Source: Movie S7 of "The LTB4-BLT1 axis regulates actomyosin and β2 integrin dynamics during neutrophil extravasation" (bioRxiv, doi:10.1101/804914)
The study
The authors image neutrophils in inflamed mouse footpads and in vitro, and test what LTB4 and its receptor BLT1 do in them. Neutrophils make LTB4 after sensing primary chemoattractants.

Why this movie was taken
Integrin trafficking could not be resolved well enough in the living footpad, so primary human blood neutrophils (PMNs) were filmed on fibrinogen-coated glass by 3D time-lapse confocal microscopy (63x). They were pre-treated for 20 min with vehicle (DMSO, left) or 20 µM LY223982, a BLT1 antagonist (right; the title card spells it LY233982), then stimulated with the bacterial peptide analogue fNLFNYK (100 nM). White/grey: Alexa 488-conjugated antibody to ITGB2 (human β2 integrin). Magenta: CellMask Deep Red, plasma membrane. Part A shows projections of 3D stacks; Part B shows a section from the cell bottom. About 10 min of acquisition; a clock is printed. Scale bar 3 µm in the last frame. Title cards are included, and the right panel is empty in the last frame. The frame interval is not stated.

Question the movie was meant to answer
Where is ITGB2 in the cell over time after stimulation, and does blocking BLT1 change this?

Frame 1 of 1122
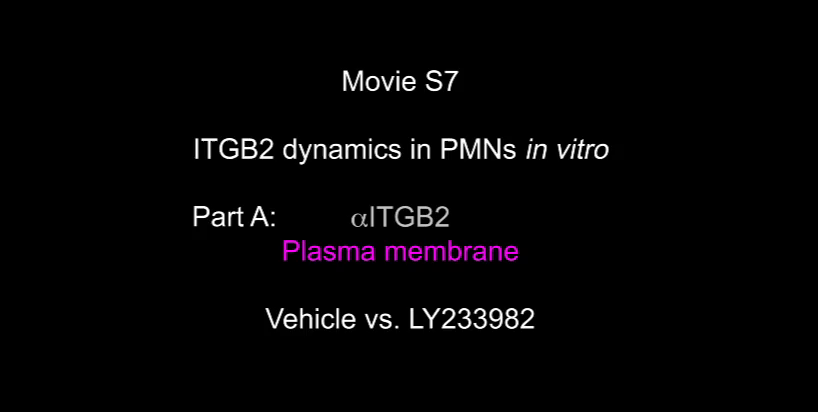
Human neutrophils carry β2 integrins, mainly LFA-1 (αLβ2) and Mac-1 (αMβ2), which share the ITGB2 chain. Mac-1 binds fibrinogen, so the coated glass gives these cells a direct adhesive ligand. In resting neutrophils much of the Mac-1 is stored in granules and secretory vesicles, and the surface pool is largely in a low-affinity state. From other work, formyl peptides acting through FPR1 switch on Gi signalling, actin polymerisation, granule fusion and inside-out integrin activation. The cell then adheres, spreads and polarises, while integrins are endocytosed and recycled to renew adhesions.

The same stimulus makes neutrophils synthesise and release LTB4, which acts back on BLT1 on the same cell and its neighbours, amplifying the primary signal. Here fNLFNYK supplies that signal in both conditions, and LY223982 removes the BLT1 relay in one. The comparison therefore asks whether ITGB2 placement needs LTB4 feedback or whether formyl-peptide signalling suffices. The antibody reports where labelled ITGB2 sits, not whether it is active, and CellMask outlines the membrane; an antibody bound to live cells could itself influence integrin clustering or uptake.

No cell is visible yet: this is the title card for Part A, so the neutrophils' starting state cannot be judged.

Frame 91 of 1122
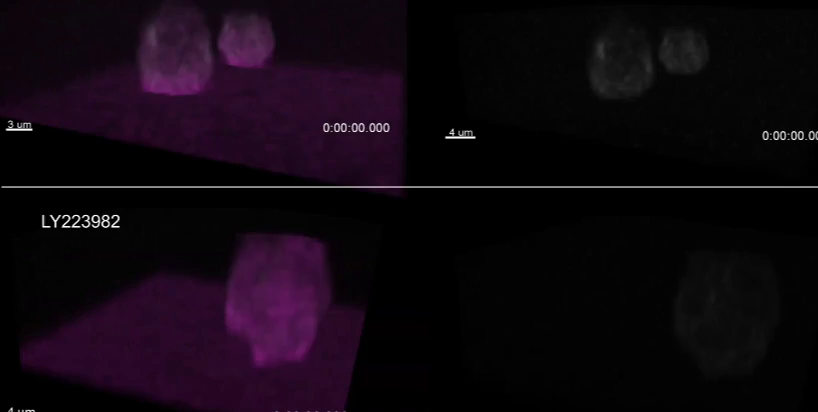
At clock zero the neutrophils are still compact and upright on the fibrinogen, with little sign of spreading or a leading edge, so adhesion and polarisation have barely begun. In the two vehicle cells (the unlabelled row, by elimination), ITGB2 lies in uneven patches over much of the cell, brighter along parts of the outline and with no clear front or rear. This fits a dispersed surface pool, although a projection cannot separate surface clusters from vesicles just beneath. CellMask is strongest at the base of the larger cell, probably where membrane meets the glass. Axial blur may exaggerate the cells' height.

The LY223982-treated cell is also unspread, with a narrower foot, and its ITGB2 is fainter and more diffuse. As this difference exists at the start, it cannot be read as a failed response: pretreatment, donor-cell variation, labelling or display settings could explain it. Redistribution within each cell over time is the safer comparison.

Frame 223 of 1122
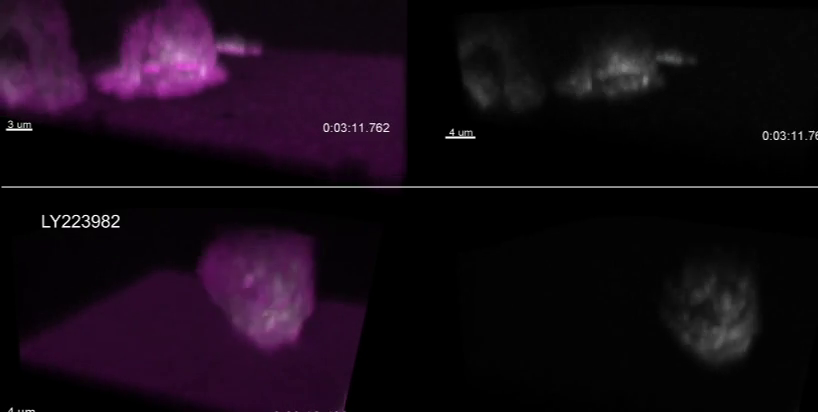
The vehicle neutrophils convert quickly to firm adhesion. Within about 30 s the larger cell flattens and pushes out a broad membrane skirt, probably Rac- and Arp2/3-driven actin growth stabilised by ITGB2 binding fibrinogen. ITGB2 clusters in the central body while the new skirt stays dim, so membrane advances ahead of most labelled integrin; a projection cannot say how near the glass these clusters lie. Between about 1.5 and 2 min a tall dome rises above the persisting skirt, perhaps by actomyosin contraction. By 3:11 ITGB2 is brighter in the lower body and in spots within the skirt, consistent with delivery or clustering near the base. The neighbour thins into an ITGB2-rich sheet, domes briefly from 2:19, and leaves only a narrow ITGB2-rich strip in view by 3:07. Another cell enters.

The LY223982 cell stays tall and narrow-footed, yet its mean ITGB2 signal nearly triples by 3:11 and gathers into bright patches from about 1 min, later strongest toward the base. Its initial dimness therefore does not last: integrin newly brought to the surface, continued antibody binding or clustering could each contribute. Clustering proceeds without spreading, suggesting BLT1 helps couple integrin to adhesion; one cell cannot establish this.

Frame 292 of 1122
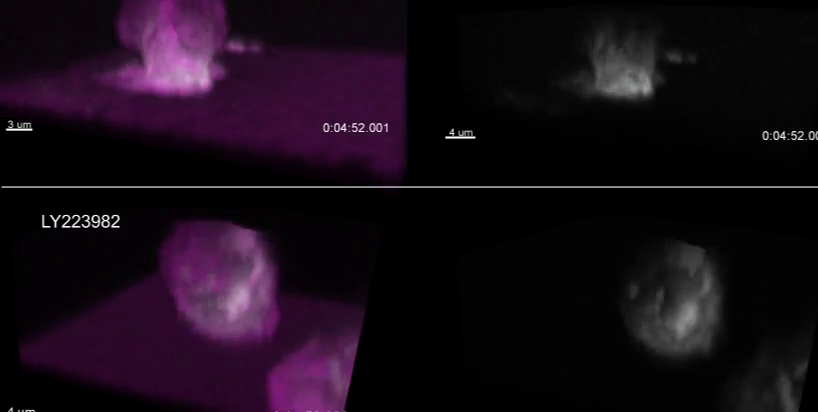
The larger vehicle neutrophil contracts around its adhesive base. The separate ITGB2 spots of 3:11 merge by about 4:34 into a dense band low in the body, while the membrane dome above stays comparatively poor in ITGB2. The skirt narrows to a thin apron, and the band narrows with it instead of staying where the spots were. Cortical actomyosin is probably drawing this integrin inward, and overlap with the dome's labelled wall or recycling to the base could brighten the band. What looks retained is a faint spray of ITGB2 on the glass to one side of the body, seen by 4:52. The neighbour that entered flattens, reaches this cell by 3:29, and stretches thin with an ITGB2-bright end. By about 4:38 almost nothing of it remains, and it shrinks back toward the edge of the imaged volume, so it most likely crawled out of view.

The LY223982 cell is not inert: it pushes out short lobes and from about 3:50 its whole body begins to move sideways, but no lobe becomes a lasting skirt. Its many small ITGB2 patches coarsen into a few larger ones, mostly on one side, and these keep moving between base and flank. The basal bias is therefore unstable, which fits weak anchoring to fibrinogen. A second treated cell is entering.

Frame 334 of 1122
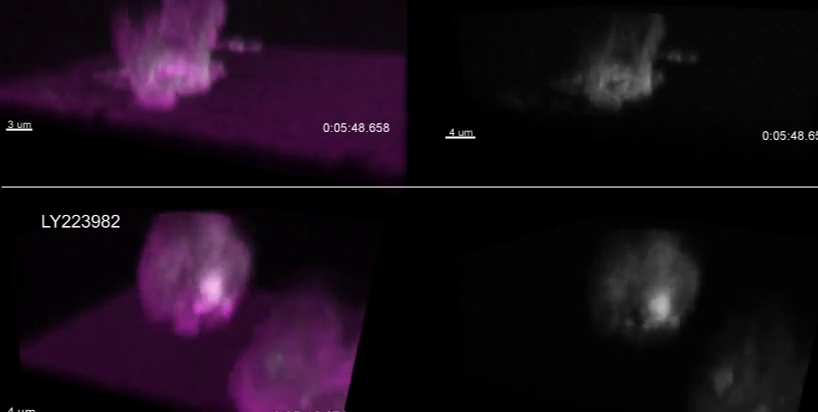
The vehicle neutrophil keeps ITGB2 at its base, but the pool is being rearranged. The dense band at 4:52 loosens into a brighter rim and strands around a CellMask-rich centre, and from about 5:22 ITGB2 also runs up the flanks. Small basal lobes come and go from about 5:05, and one that is clear by 5:31 persists. It carries less ITGB2 than the base, so membrane again seems to lead integrin, although a thin sheet would look dim in any case. Adhesion turnover with renewed actin-driven protrusion would fit, so the compact band was a passing state.

The LY223982 cell tries to spread and fails. At 5:22 it puts out ITGB2-poor lobes around its base, but they are largely gone by 5:31, leaving a narrow foot. Meanwhile its body travels sideways by more than a third of its width, so it is crawling without spreading. ITGB2 then gathers low in the cell, becoming one bright focus just above small membrane lobes by 5:48. CellMask brightens in the same region, so folded membrane or clustered endosomes could contribute. BLT1 blockade therefore does not prevent movement or low concentration of ITGB2; stable protrusion is what is missing. The second treated cell moves further into view, with mostly dim ITGB2 and a few patches.

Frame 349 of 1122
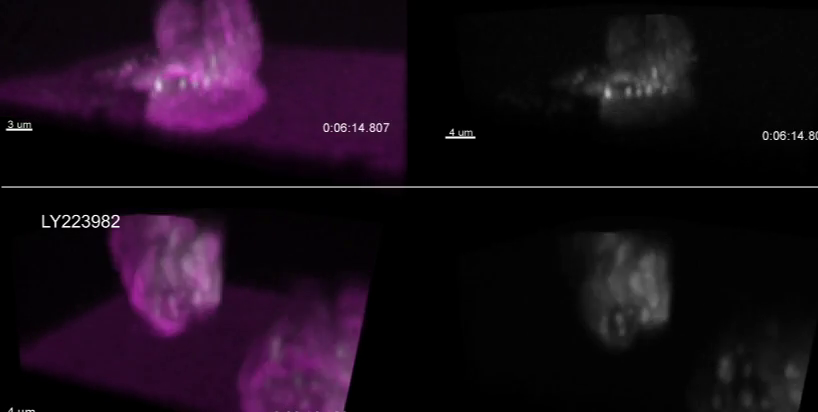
The vehicle neutrophil turns the small basal lobe of 5:31 into a broad, fan-like lamella, fastest after 5:57, probably through renewed Rac/Arp2/3-driven actin assembly. As the fan widens, the strands of ITGB2 around the base and along the flanks give way to a row of discrete bright spots where lamella meets cell body, clear by 6:06. The row stays nearly in place while the membrane edge advances and remains ITGB2-dim. That would fit ligand-bound clusters anchored to fibrinogen behind the front, but vesicles of internalised integrin held at the lamella base would look similar here.

The LY223982 cell does the opposite: its bright basal focus disperses within about 20 s, and ITGB2 ends as several patches, mostly up one flank, above a tapering foot with small basal spots. The low concentration at 5:48 was therefore transient. The cell keeps drifting sideways as this happens, so it moves without a lamella. The second treated cell now shows several distinct ITGB2 spots, so cluster formation itself survives BLT1 blockade. Whether it also spreads cannot be judged yet, because only part of it is in view; what the first treated cell lacks is a lasting lamella with clusters lined up behind it.

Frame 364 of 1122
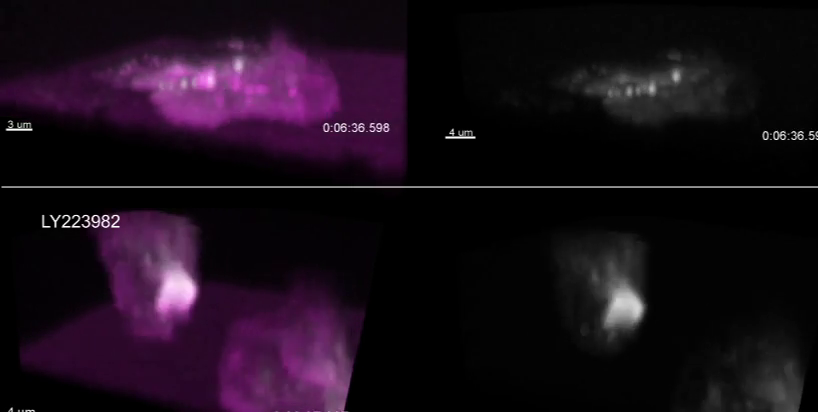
The vehicle neutrophil flattens fully: between 6:15 and 6:28 its tall dome sinks as a second broad, ruffled lobe spreads sideways from the first fan, and by 6:37 the cell is a low, elongated sheet. The dome's membrane and cytoplasm probably feed this actin-driven lobe, although a second cell sliding down onto the glass is not excluded. The ITGB2 spots behind the first fan hardly move while the body above them collapses and shifts, which strengthens the case for clusters anchored to fibrinogen. A further bright spot extends the row toward the new lobe, whose edge stays ITGB2-dim.

The LY223982 cell first rounds up, its patches blurring into diffuse signal and a curved ridge by 6:24. From 6:32 ITGB2 condenses into one intense mass low on one flank, again with CellMask, so folded membrane probably contributes. This resembles capping, which antibody crosslinking could promote, and it recalls the 5:48 focus: ITGB2 repeatedly gathers without spreading. The second treated cell's spots become hard to make out in projection as the cell domes over them, which need not mean that they disperse.

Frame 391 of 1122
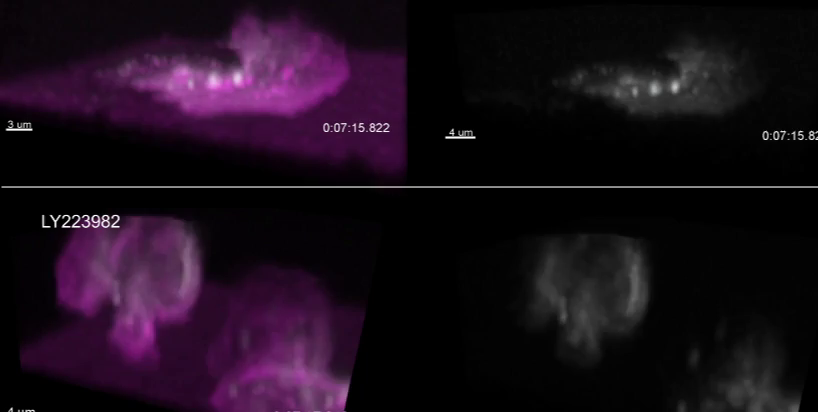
The vehicle neutrophil is polarising. The end that formed the second lobe sends up a tall, fan-shaped ruffle from about 6:50, probably by renewed actin assembly, while the opposite end stays a thin tail dotted with ITGB2. The row behind the lamella resolves into about three brighter spots that barely move as a membrane-poor notch opens above them and the ruffle grows. This again fits substrate-anchored clusters; their brightening suggests merging or recruitment. The low sheet of 6:37 was therefore brief.

The LY223982 cell's intense ITGB2 mass holds until about 6:54, then breaks into streaks by 7:07, and CellMask fades with it. Such fast, joint reversal favours an unfolding membrane fold over a stable antibody-induced cap. ITGB2 ends as curved bands along the flanks, while a side lobe and a narrow foot stay ITGB2-poor. The second treated cell gathers basal spots above a broader, CellMask-rich rim, perhaps the start of spreading, so failure to spread may not be uniform under BLT1 blockade.

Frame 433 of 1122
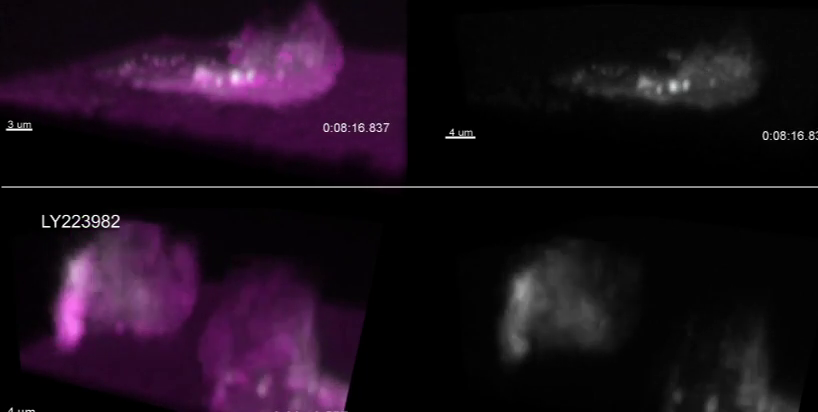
The vehicle neutrophil keeps its layout of front, ITGB2 row and tail, but the row is no longer fixed. The ruffle sinks by 7:46 and rises again by 8:16, presumably through cycles of actin assembly and collapse. Over the same minute the bright spots slide toward it by about 1-2.5 µm, the trailing ones fastest, so the row closes up. The dotted tail does not move. The two pools are therefore held differently: the tail fits adhesion to fibrinogen, while the row could be sliding adhesions, integrin swept along with the body, or vesicles.

The LY223982 cell cannot keep its foothold. Its ITGB2 bands blur by 7:33, several basal lobes become CellMask-rich at 7:46, and the narrow foot is gone by 7:55. CellMask then condenses into a single knob low on one flank by 8:03, with only modest ITGB2; by 8:16 this is an upright ridge rich in both. Membrane gathers first and ITGB2 follows, which again fits folding or contraction better than integrin capping alone.

The second treated cell flattens at about 7:46 but domes up again by 8:16. It keeps its basal ITGB2 spots throughout, so the doming need not mean that it has lost its spread base.

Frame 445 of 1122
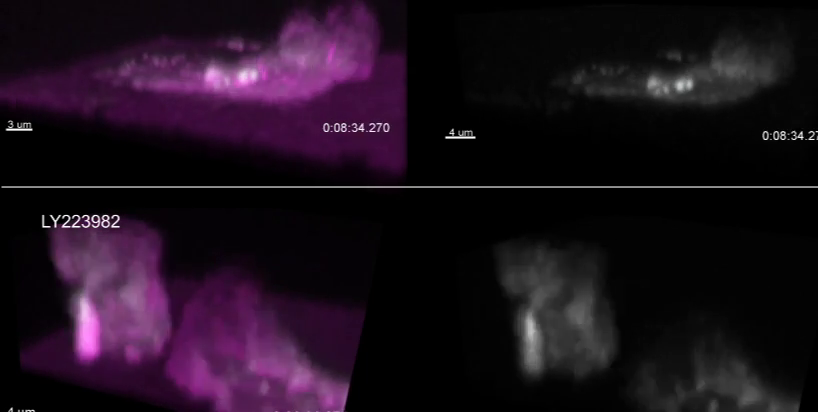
The vehicle neutrophil keeps pushing its front outward and its ITGB2 row follows slowly. The single tall ruffle leans forward from 8:21 and by 8:34 has become two rounded, ITGB2-dim lobes, probably from uneven actin assembly or pressure-driven bulging. The bright spots creep roughly 0.5-1 µm the same way and close up further, while the dotted tail stays put. The front outruns them, so they are not carried in the advancing edge itself; being drawn along with the cell body fits better.

The LY223982 cell reshapes its body instead of widening its foothold. Its flank ridge shortens and sharpens into a compact rod rich in CellMask and ITGB2, reaching down beside the body like a foot, while the upper body bulges out above it on the same side, perhaps by cortical contraction displacing cytoplasm. The cell has been travelling toward this side, which weakens a uropod reading; a contracting foot or a tight membrane fold would both fit. Only a small CellMask-rich knob grows beneath the cell.

The second treated cell slumps again from 8:29, widening toward its neighbour as its basal ITGB2 spots become less distinct; whether this widening lasts is still open.

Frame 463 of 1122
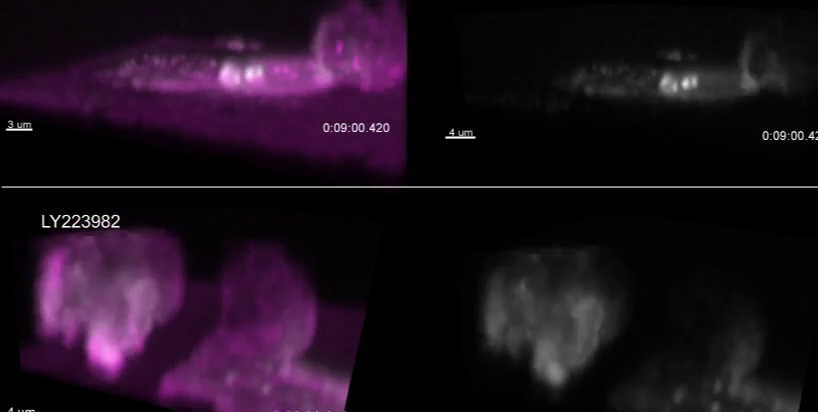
The LY223982 cell gathers itself onto a single narrow foot. Its flank rod tilts inward by 8:43 and shortens into a CellMask-rich knob at the tip of a tapering body by 8:51, so a contracting stalk or foot now fits better than a simple fold. As it shortens, its intense ITGB2 fades and several patches appear in the body, blurring by 9:00; unfolding membrane or integrin redistribution would fit. A new CellMask-rich ridge then forms on the outer flank, but still no lasting lamella.

The second treated cell is low and wide at 8:43, then raises a rounded, ITGB2-dim bulb by 9:00 while its broad, ITGB2-spotted base persists. BLT1 blockade thus does not abolish broad contact in this cell.

The vehicle neutrophil's ITGB2 row creeps about 1 µm further toward the front and stays compact. Its front lobes merge into a rounded bulge, and from about 8:47 a curved ITGB2-rich border marks its junction with the flat sheet. This could be a contracting neck or contact with an arriving cell.

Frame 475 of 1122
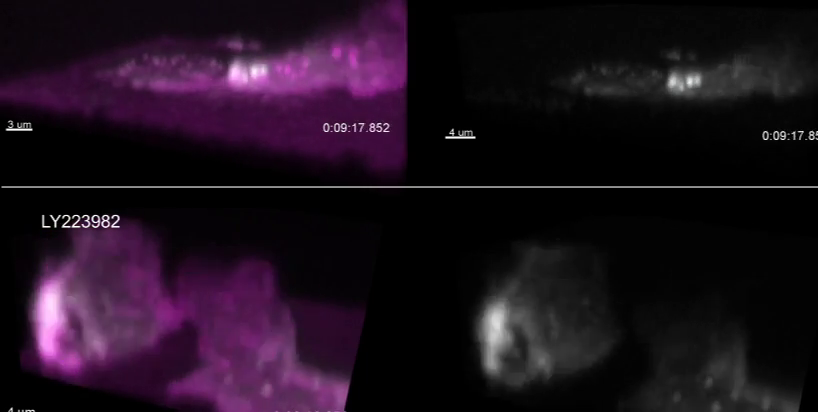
The LY223982 cell reorganises its narrow foot rather than building on it. The foot's CellMask-rich knob stretches toward the outer flank and by 9:09 is continuous with the ridge there. ITGB2, modest in that ridge at 9:00, then concentrates in it to become the cell's brightest pool by 9:13, while the rest of the body dims. Membrane again gathers before ITGB2, as at 8:03. A dark gap opens between ridge and body, so this is probably a folded or contracted strip of surface carrying its integrin, though lateral integrin flow could add to it. On the opposite side an ITGB2-dim point pushes out and meets the second treated cell, whose bulb broadens above its still-spotted base. The blocked cell can therefore hold opposite ends with different ITGB2, but without a lamella spread on the glass.

In the vehicle neutrophil, the curved ITGB2 border fades and the bulge sinks into the sheet by 9:17, favouring a transient neck or fold over lasting contact with another cell. The bright ITGB2 row persists.

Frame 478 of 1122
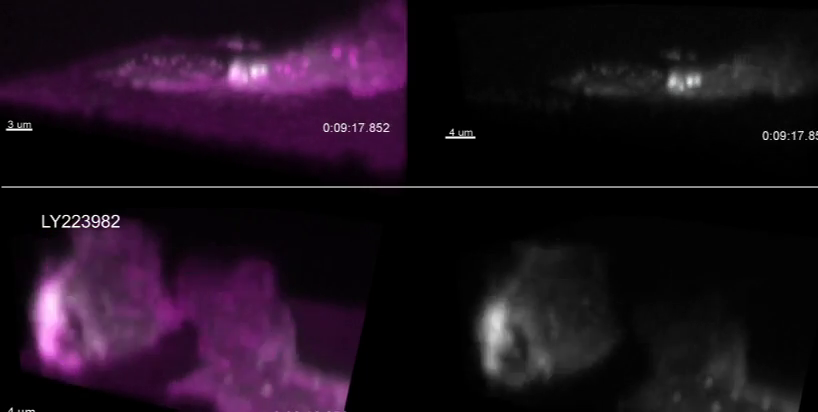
Neither condition advances here: the clock still reads 9:17, so this is the same time point shown again, and the unchanged cells say nothing about how stable their adhesions are. The vehicle neutrophil's bright ITGB2 row behind its ruffled front, and the LY223982 cell's ITGB2-rich flank ridge and ITGB2-dim point touching its neighbour, are the same states described in the last note. Whether that ridge disperses, as the earlier ITGB2 concentrations in this cell did, remains open.

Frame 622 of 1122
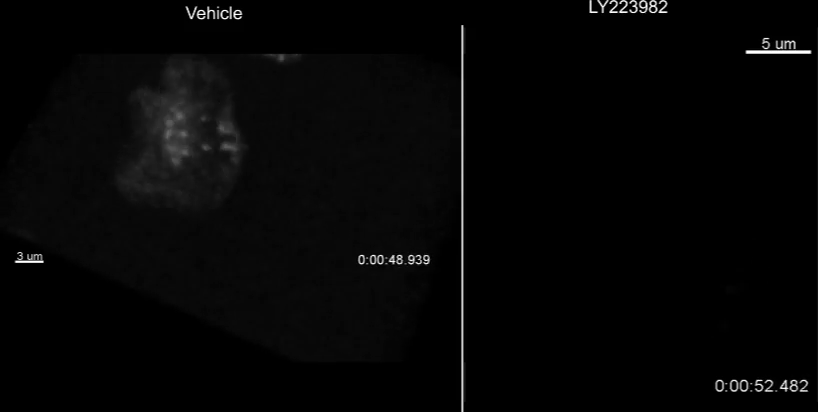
The basal section returns to the start of stimulation and shows the vehicle neutrophil building its adhesive face within a minute. At 0:04 its footprint is round, about 9 µm across, with ITGB2 along the rim and in patches inside. By 0:26 ITGB2 gathers into bright strands under the centre while a dim margin spreads around them. By 0:48 the footprint is lobed, roughly 13 by 16 µm, and the strands have become discrete spots, one group central and another near one edge, with most of the margin still dim. Actin-driven membrane thus seems to outrun integrin clustering. At least some of the early clusters therefore lie at or near the glass, though vesicles just above it could contribute.

The LY223982 section shows only faint ITGB2 patches at 0:04, nearly gone by 0:52. This fits poor basal ITGB2 recruitment and a narrow foot, but weaker labelling, display scaling or section height could contribute.

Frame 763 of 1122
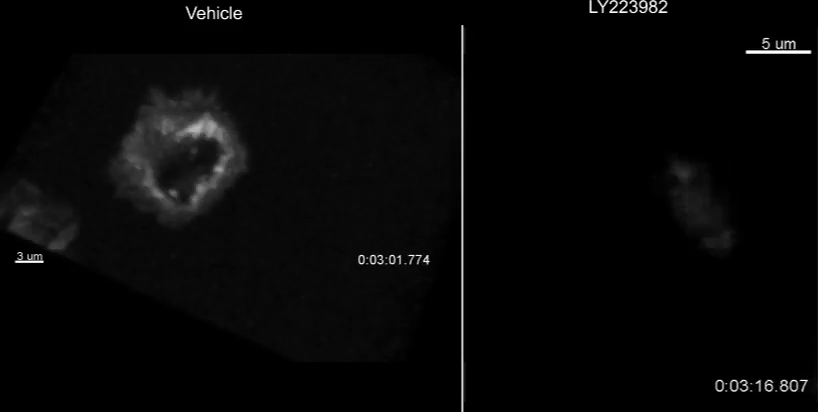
The vehicle neutrophil spreads until about 1:34, to roughly 18-19 µm across, then reorganises ITGB2 from central spots into a ring. The spots thin out, and by 1:56 a thin ring surrounds an ITGB2-poor centre. It widens by 2:39, and by 3:01 it is brighter, beaded and thickened along one arc, while the dim skirt draws in to about 15 µm. The timing matches the dome seen in projection, so the ring probably marks where cell body meets skirt, with cortical contraction pulling membrane inward. It could be integrin gathering at an adhesive belt, or simply the dome's labelled wall cut in section around unlabelled cytoplasm. The late, uneven brightening suggests some real local concentration.

The LY223982 cell now brings more ITGB2 to its base, but only intermittently. Patches return by 1:18, almost vanish again at about 2:42, and within seconds form a compact footprint of about 6 µm at 2:50. By 3:16 that footprint has narrowed, and since about 1:40 it has shifted some 4-5 µm, without a ring or skirt. Contacts that are repeatedly made and lost would fit weak anchoring; a base rising and falling through the section would look similar.

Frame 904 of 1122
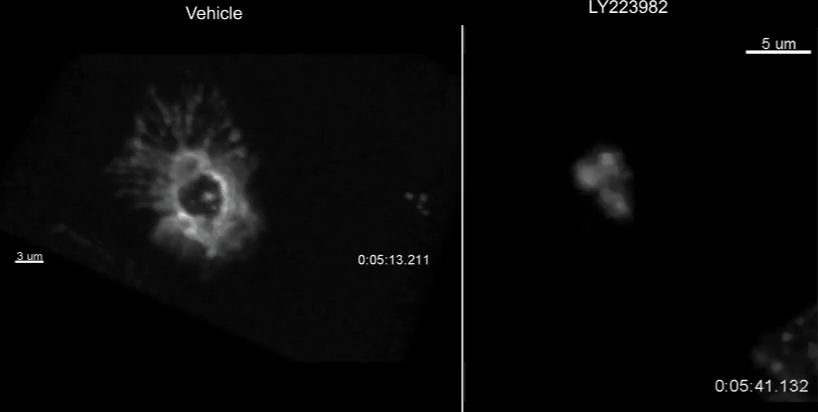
The vehicle neutrophil pulls in one side of its skirt and leaves ITGB2 anchored behind. Its ring first gapes open at 3:24, then tightens from about 9-11 µm along its longer axis to a round 6-7 µm by 4:28, probably as cortical actomyosin contracts. From 4:06 the skirt on one side thins into radial, increasingly beaded ITGB2 strands whose outer ends stay in place for a minute. These look like retraction fibres held to fibrinogen, supporting retained, ligand-bound integrin; recycling need not explain them. From about 4:48 new lobes push out on the opposite side, an early front-rear axis. The neighbour touches the shrinking skirt, then withdraws across the edge of the imaged volume.

The LY223982 cell's footprint brightens by 4:26, stays bright for most of a minute, diffuses, then forms a few rounded patches by 5:41. It stays mostly 4-6 µm across and keeps changing shape, without ring or anchored strands, while it travels about 7 µm from its place at 3:20. The blocked cell therefore moves over fibrinogen and ITGB2 reaches its base; what seems missing is durable anchorage. The second treated cell enters with small basal spots.

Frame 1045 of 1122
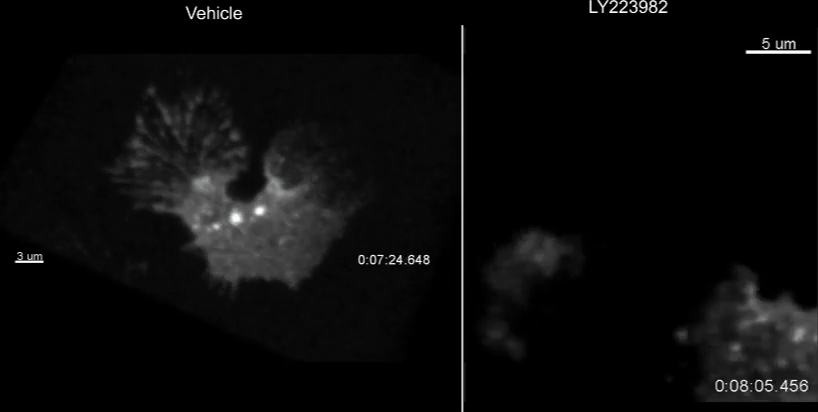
The vehicle neutrophil builds a front while its rear adhesions stay put. A lobe extends by 5:34 and becomes a broad lamella by 6:18, with thin, fairly even ITGB2. The ITGB2 ring disappears as the dome sinks, so it was probably mostly the dome's wall cut in section rather than an adhesive belt. A row of ITGB2 spots appears at its edge; the brighter ones stay within about 1 µm from 6:18 for a minute as new lobes advance, and two dominate by 7:24. The beaded rear strands barely move. Clusters held on fibrinogen would fit, though vesicles just above the glass remain possible.

The first LY223982 cell travels about 10 µm in these 2.4 minutes. Its basal ITGB2 condenses into compact foci at 5:54 and 6:42, the latter already several micrometres further on, fades to traces between about 7:17 and 7:48, and returns as a curved patch at 8:05. It thus makes and drops contacts along its path, leaving no strands behind. The second treated cell does spread: its edge advances nearly 5 µm between 5:41 and 6:59, past a basal spot that stays in place for much of that time. Its ITGB2 spots are scattered rather than lined up behind a front, suggesting BLT1 supports organisation more than spreading itself, although its footprint is only partly in view.

